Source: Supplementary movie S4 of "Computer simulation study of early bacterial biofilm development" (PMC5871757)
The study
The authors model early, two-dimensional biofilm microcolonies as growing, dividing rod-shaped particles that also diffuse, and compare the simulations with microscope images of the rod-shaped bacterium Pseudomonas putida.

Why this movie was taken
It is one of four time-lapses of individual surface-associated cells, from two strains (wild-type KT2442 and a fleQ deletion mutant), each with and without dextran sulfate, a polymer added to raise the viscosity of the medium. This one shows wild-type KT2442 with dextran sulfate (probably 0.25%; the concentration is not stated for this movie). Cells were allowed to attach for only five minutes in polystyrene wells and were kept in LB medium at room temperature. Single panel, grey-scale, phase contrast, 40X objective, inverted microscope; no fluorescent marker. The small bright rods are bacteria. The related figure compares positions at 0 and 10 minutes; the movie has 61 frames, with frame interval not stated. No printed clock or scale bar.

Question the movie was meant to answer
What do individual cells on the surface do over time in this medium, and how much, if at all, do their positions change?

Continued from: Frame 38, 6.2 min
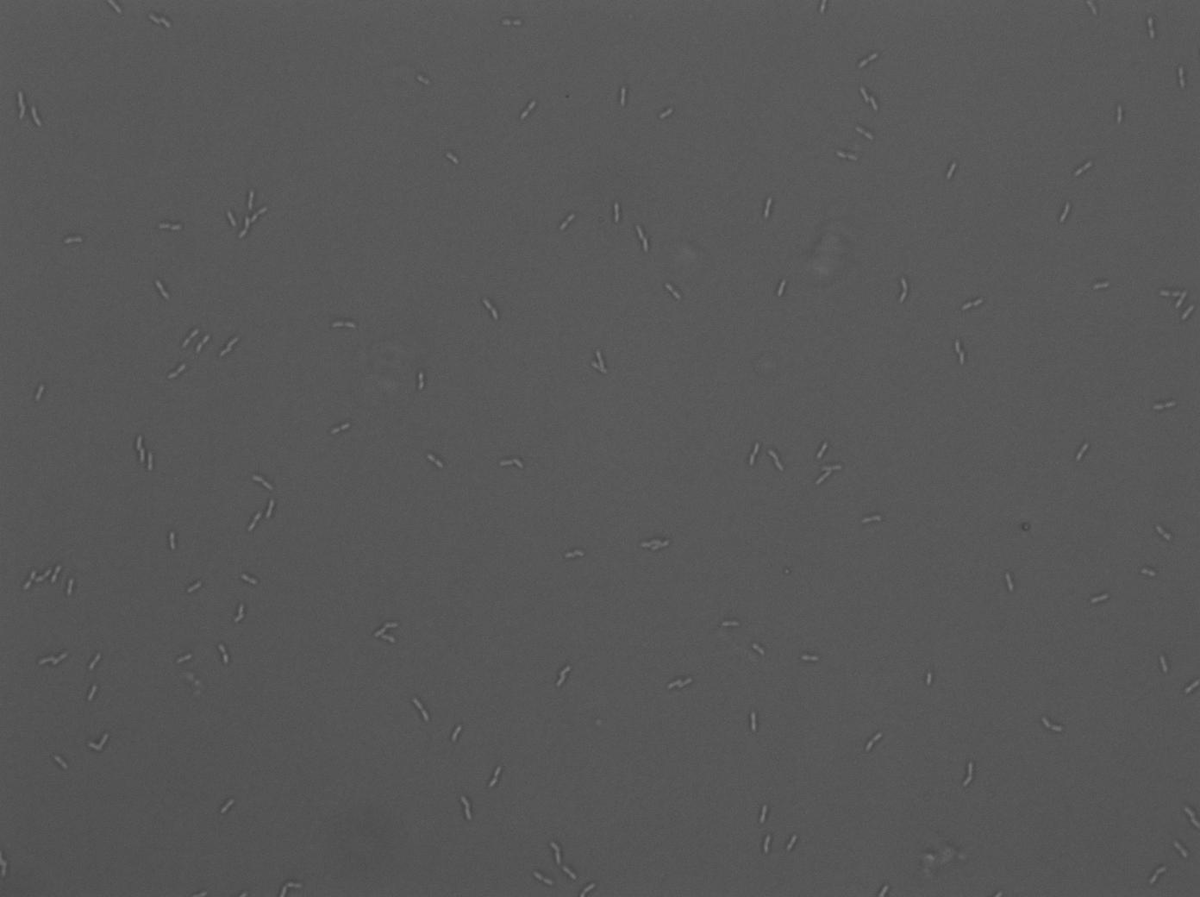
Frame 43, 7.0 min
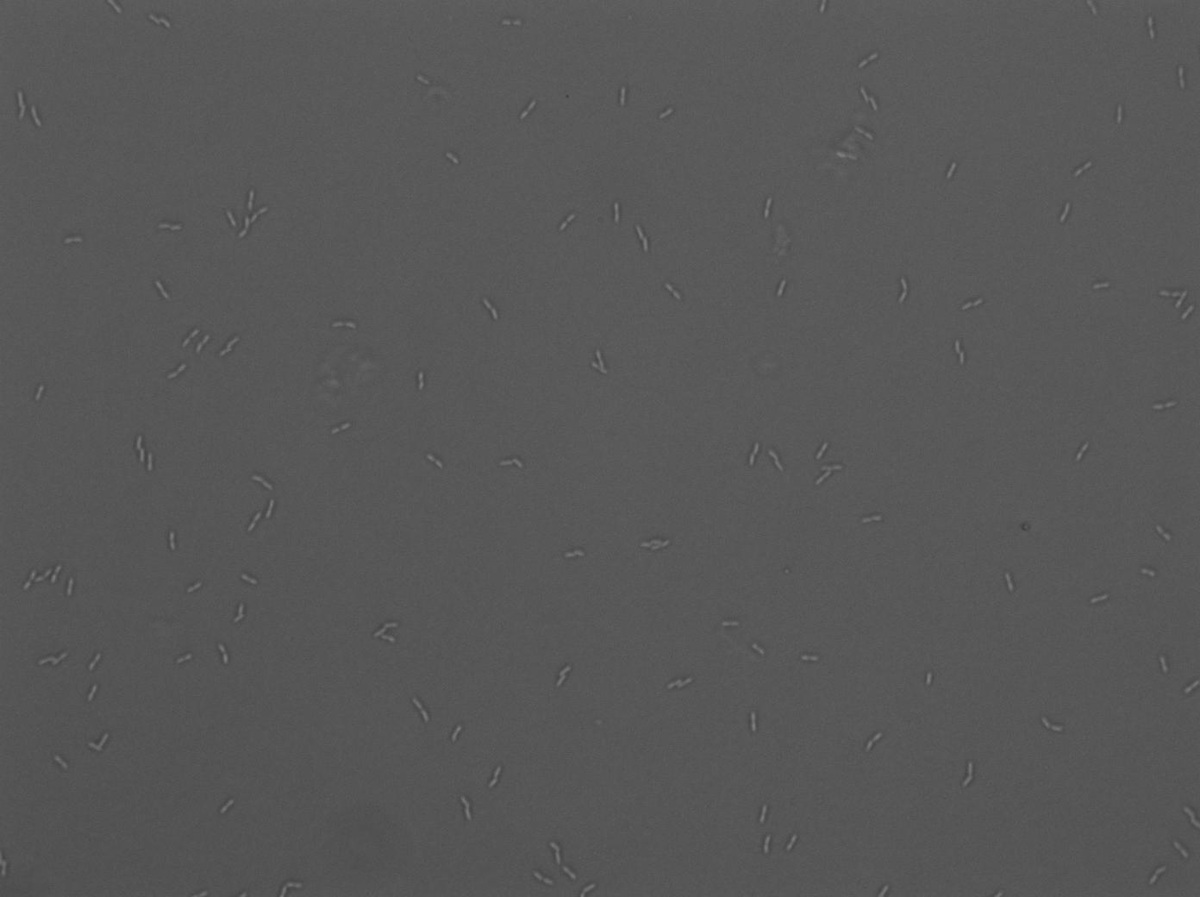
The attached cells stay anchored while three loose aggregates travel past them in different directions. The one that had tumbled beside the isolated rod moves on about six cell lengths to the short file of cells at the upper right and grows grainy as it overlaps two of them. Another, hazy at first, moves four or five cell lengths sideways, sharpens beside a single rod by 6.8 min, then lies just past its lower end. The low clump slides out of the field. None of the rods they pass is dragged or turned, though all go on lengthening slowly, to about 18% above the start.

This changes my view of what moves them. If a cell is about 2 µm long, aggregates this large should diffuse only 2 or 3 µm in this time, even in water, and should tumble far more slowly than the earlier turns. Diffusion alone is therefore unlikely; local convection is more probable, or swimming cells pushing or carried inside, though none is resolved. Unattached cells should be carried along too, although flow weakens near the plastic, so adhesion remains the best explanation. I see no landing or departure.

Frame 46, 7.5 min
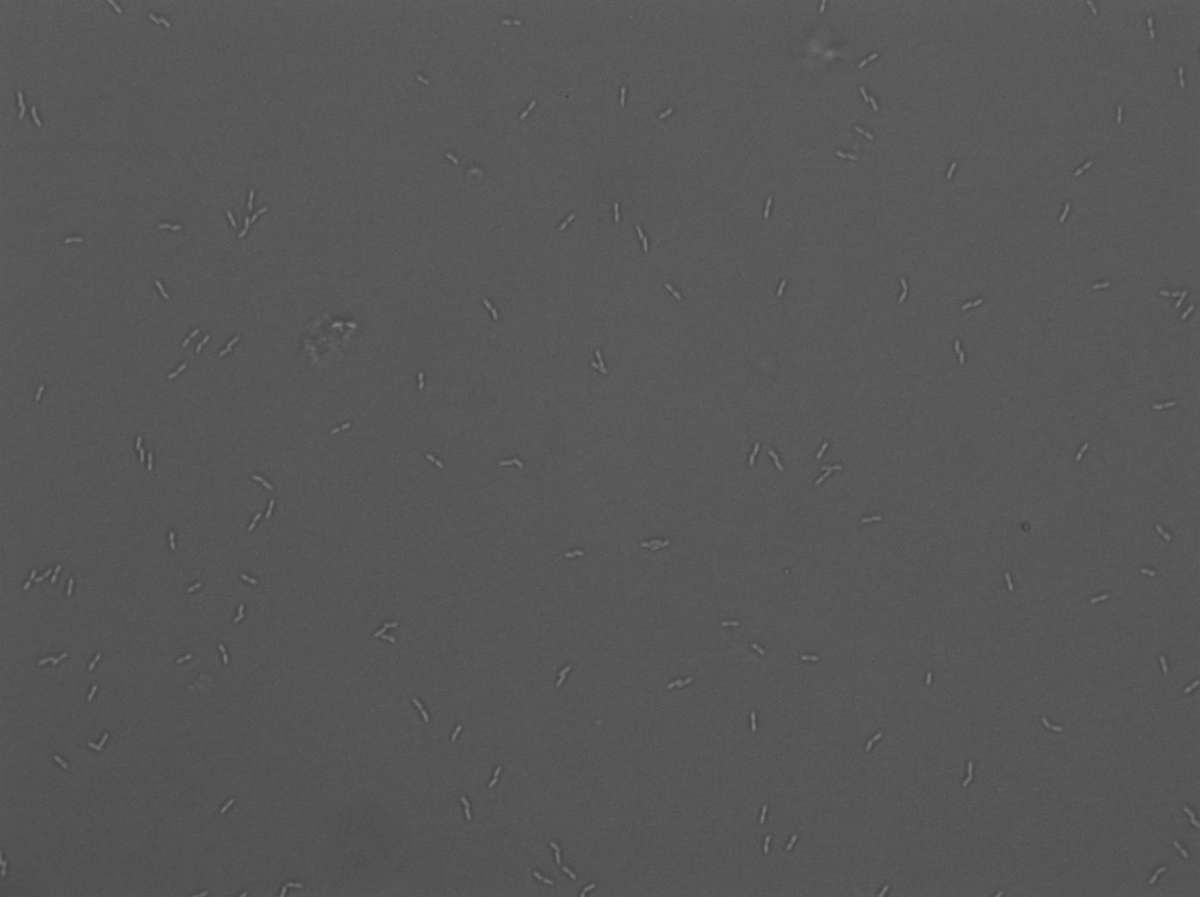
The attached cells keep their grip as more loose material crosses them. The aggregate at the upper-right file of cells travels up and past it within about 20 s, then slows and blurs. Meanwhile a small hazy body to its left moves the opposite way, passing close to a single rod, and a faint patch in the lower left crosses another. Neither rod turns or slides.

The largest aggregate, a hazy cloud below a horizontal pair of cells, sharpens into a mesh of grains and now overlaps that pair. It has probably sunk toward the plastic, since the bacteria stayed in focus. The pair holds its line, though contact is unproven.

Such opposed paths, with pauses, weaken my preference for convection: a single current would not do this, though currents differing with height might. Hitchhiking swimmers remain possible but unresolved. Either way, material close to the cells moves several cell lengths while they do not, as adhesion predicts. I see no departure, settled arrival or completed division through 7.5 min.

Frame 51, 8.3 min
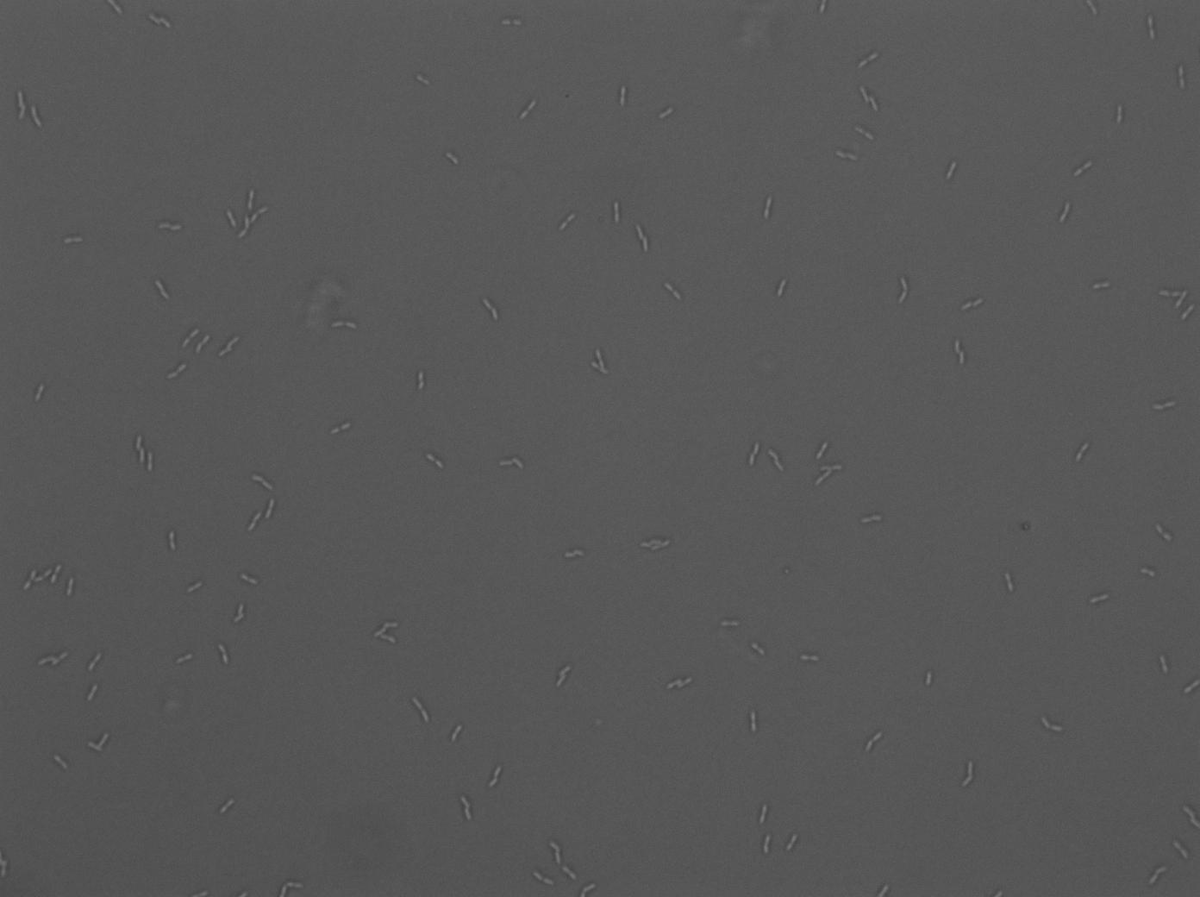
The horizontal pair of bacteria keeps its grip as the large aggregate that overlapped it moves on. The mesh shifts to one side while still touching the pair's outline at 7.7 min, then blurs, swings upright by 8.0 min and lingers as a haze just beyond it. Since the rods stay sharp, the aggregate has probably risen off the plastic. If the two touched, the contact was weak and did not pull the cells; if not, their hold remains untested. The other drifting bodies also fade or move on, and none visibly sticks.

Meanwhile the attached cells are moving through their division cycle in place. A typical rod is now more than a fifth longer than at the start, and the pinch at mid-length has deepened in many, including the middle of a pair at the left and a rod at the right edge. Some may have finished dividing, but daughters anchored where they formed would still look like one constricted rod or an end-to-end pair.

No attached cell visibly leaves or lands through 8.3 min, putting detachment probably below about 0.4% of cells per minute.

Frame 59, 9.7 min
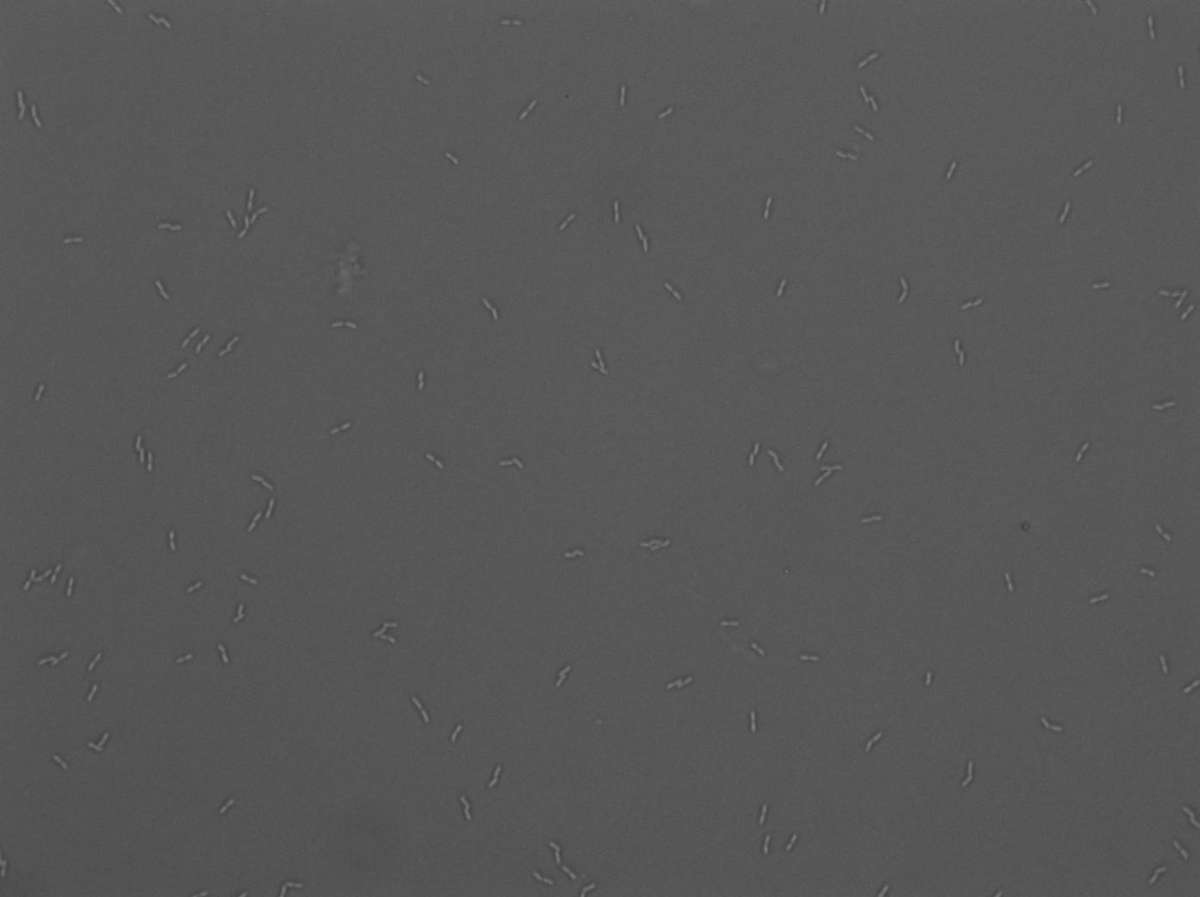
The attached bacteria have stayed where they settled for almost the full ten minutes, but they have grown there. At 9.7 min a typical rod is about a quarter longer than at the start, its middle still in place and both poles pushed outward. Mid-length pinches are deeper, and several constricted rods are more kinked, or have halves starting to slip past each other. In E. coli and P. aeruginosa, stronger grip at the old, outer poles makes daughters push against each other and buckle (PMC5856753); something similar may act here, although the outer poles clearly also slide.

I see no loss or settled arrival. With about a hundred rods, that puts detachment probably below roughly 0.3% of cells per minute.

The large aggregate beside the horizontal pair moves slowly past it and away, by one to two cell lengths in 1.4 min, and regains its grain while the rods stay sharp, so it has probably sunk again. This gentler drift is closer to what diffusion could give, though weak flow would also do it. The pair does not follow.

For the simulations, the wild-type cells' effective diffusion is close to zero here, and growth is the only clear source of displacement.

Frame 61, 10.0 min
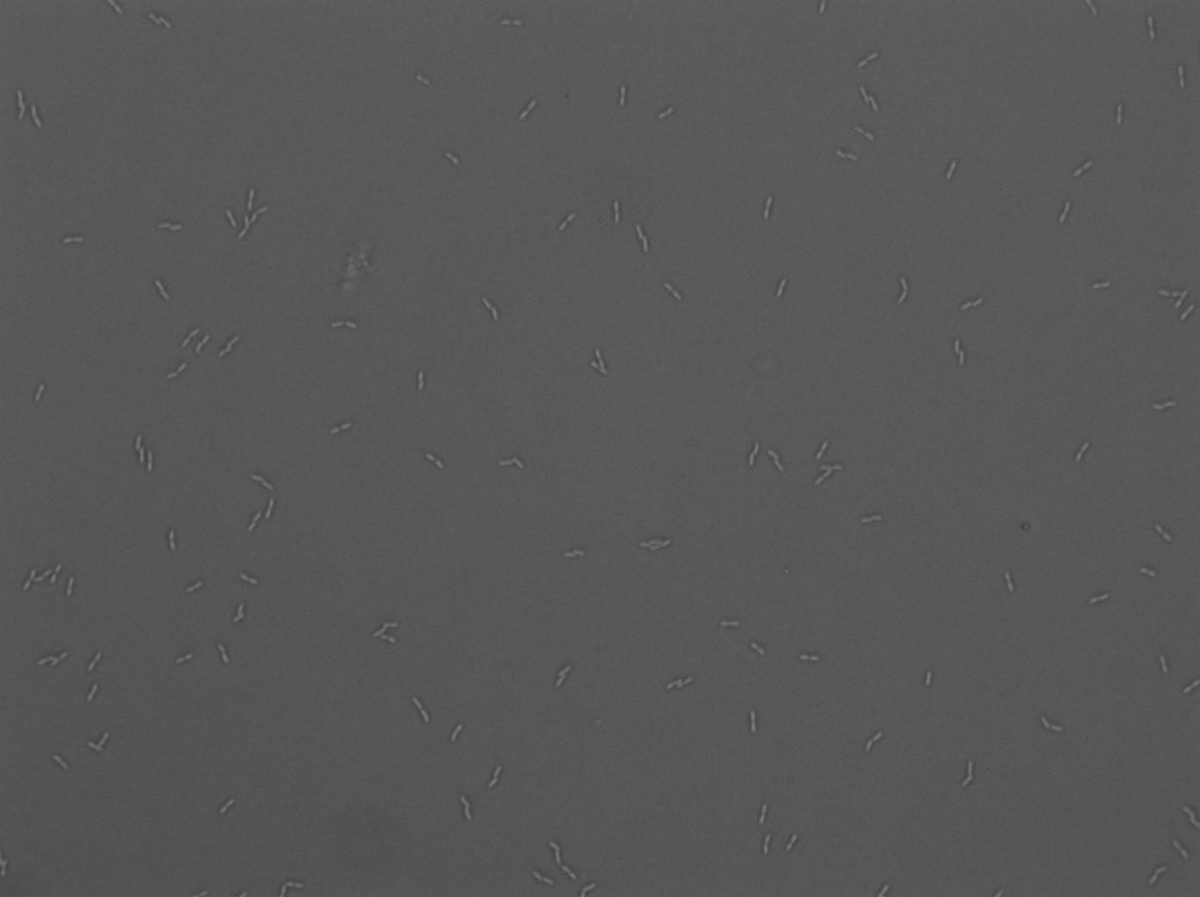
The bacteria end the ten minutes still anchored and noticeably longer, by roughly 28% on average, with no visible landing or departure. Over these last 20 s no cell visibly travels. Because they also stayed put in the frames along the way, comparing only 0 and 10 min would not hide cells that wandered and came back.

The large aggregate near the horizontal pair still moves, tilting and shifting by less than the length of that pair, while the pair does not respond. The liquid near the surface therefore remains mobile to the end.

Earlier I treated dextran sulfate only as a thickener, which was too narrow: a polymer can also push cells against a surface by depletion attraction, or alter how charged surfaces stick. The companion movies help here. Wild-type cells without the polymer also keep their places, so it is not needed to hold them. The fleQ mutant wanders many cell lengths without the polymer but mostly stays put with it. FleQ-dependent adhesion, probably through LapA, is therefore a good candidate for the wild-type hold, and the polymer seems able to restrain cells that lack it.

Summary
Wild-type *Pseudomonas putida* cells, allowed five minutes to attach, stayed anchored to the polystyrene from 0.0 to 10.0 min and grew there. About a hundred rods kept their positions, with no visible loss or settled arrival, so detachment was probably below about 0.3% of cells per minute. Whole cells did not swing, which suggests holding along the side or at several points.

Their bodies lengthened steadily, by about 10% at 3.8 min and a quarter to a third at 10.0 min, with no change in width. The middles stayed in place while both poles crept outward, so the hold must let the wall slide or re-bond. Pinches deepened, and some constricted rods kinked as they grew.

The liquid stayed mobile. A grainy aggregate turned beside one rod at 4.7–5.3 min, left by 6.2 min and passed the upper-right cells at 7.0–7.5 min. Another overlapped a horizontal pair at 7.5 min and lingered until 10.0 min, without dragging it. Thickened medium alone therefore probably does not explain the stillness.

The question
Individual cells stay where they attached: their middles show essentially no change in position over ten minutes, and 3.8, 5.3 and 7.5 min show that they did not wander and return. The local changes are elongation and, in some dividing cells, bending; a slight shift shared by the field is stage drift. Companion movies help with the cause. Wild-type cells without dextran sulfate also stay put, so the polymer is not required. Most fleQ mutant cells wander without it but stay nearly still with it. In other work, loss of FleQ weakens surface attachment (PMC5026340), and LapA, an adhesin kept on the surface when cyclic di-GMP is high, holds biofilm cells (PMC5741744). FleQ-dependent adhesion probably holds these cells, while the polymer may restrain poorly adhering ones by viscosity, depletion attraction or changed surface charge. One movie per condition cannot separate these. Rates depend on the labelled times, since the frame interval is unstated.

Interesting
1. The cells grow while anchored. On the labelled times they would double in roughly half an hour, which is fast for room temperature. Elongation is certain; the rate depends on the frame interval. Test with a stated clock and measured stage temperature.

2. Several constricted rods, including one at the lower right and one right of centre in the upper half, kink as they lengthen, and others have halves that slip past each other. In *E. coli* and *P. aeruginosa*, stronger adhesion at old poles makes daughters buckle (PMC5856753). The kinks are visible; the cause here is a guess. Test with a membrane dye, a division inhibitor and *lapA* mutants.

3. Aggregates move on opposed paths, with turns and pauses, faster than diffusion should allow. Similar bodies appear in the fleQ movie with polymer but are not evident in either movie without it, so the polymer probably forms or promotes them. They could ride uneven convection or carry swimming cells. Test with tracer beads, a DNA stain and cell-free medium with polymer.

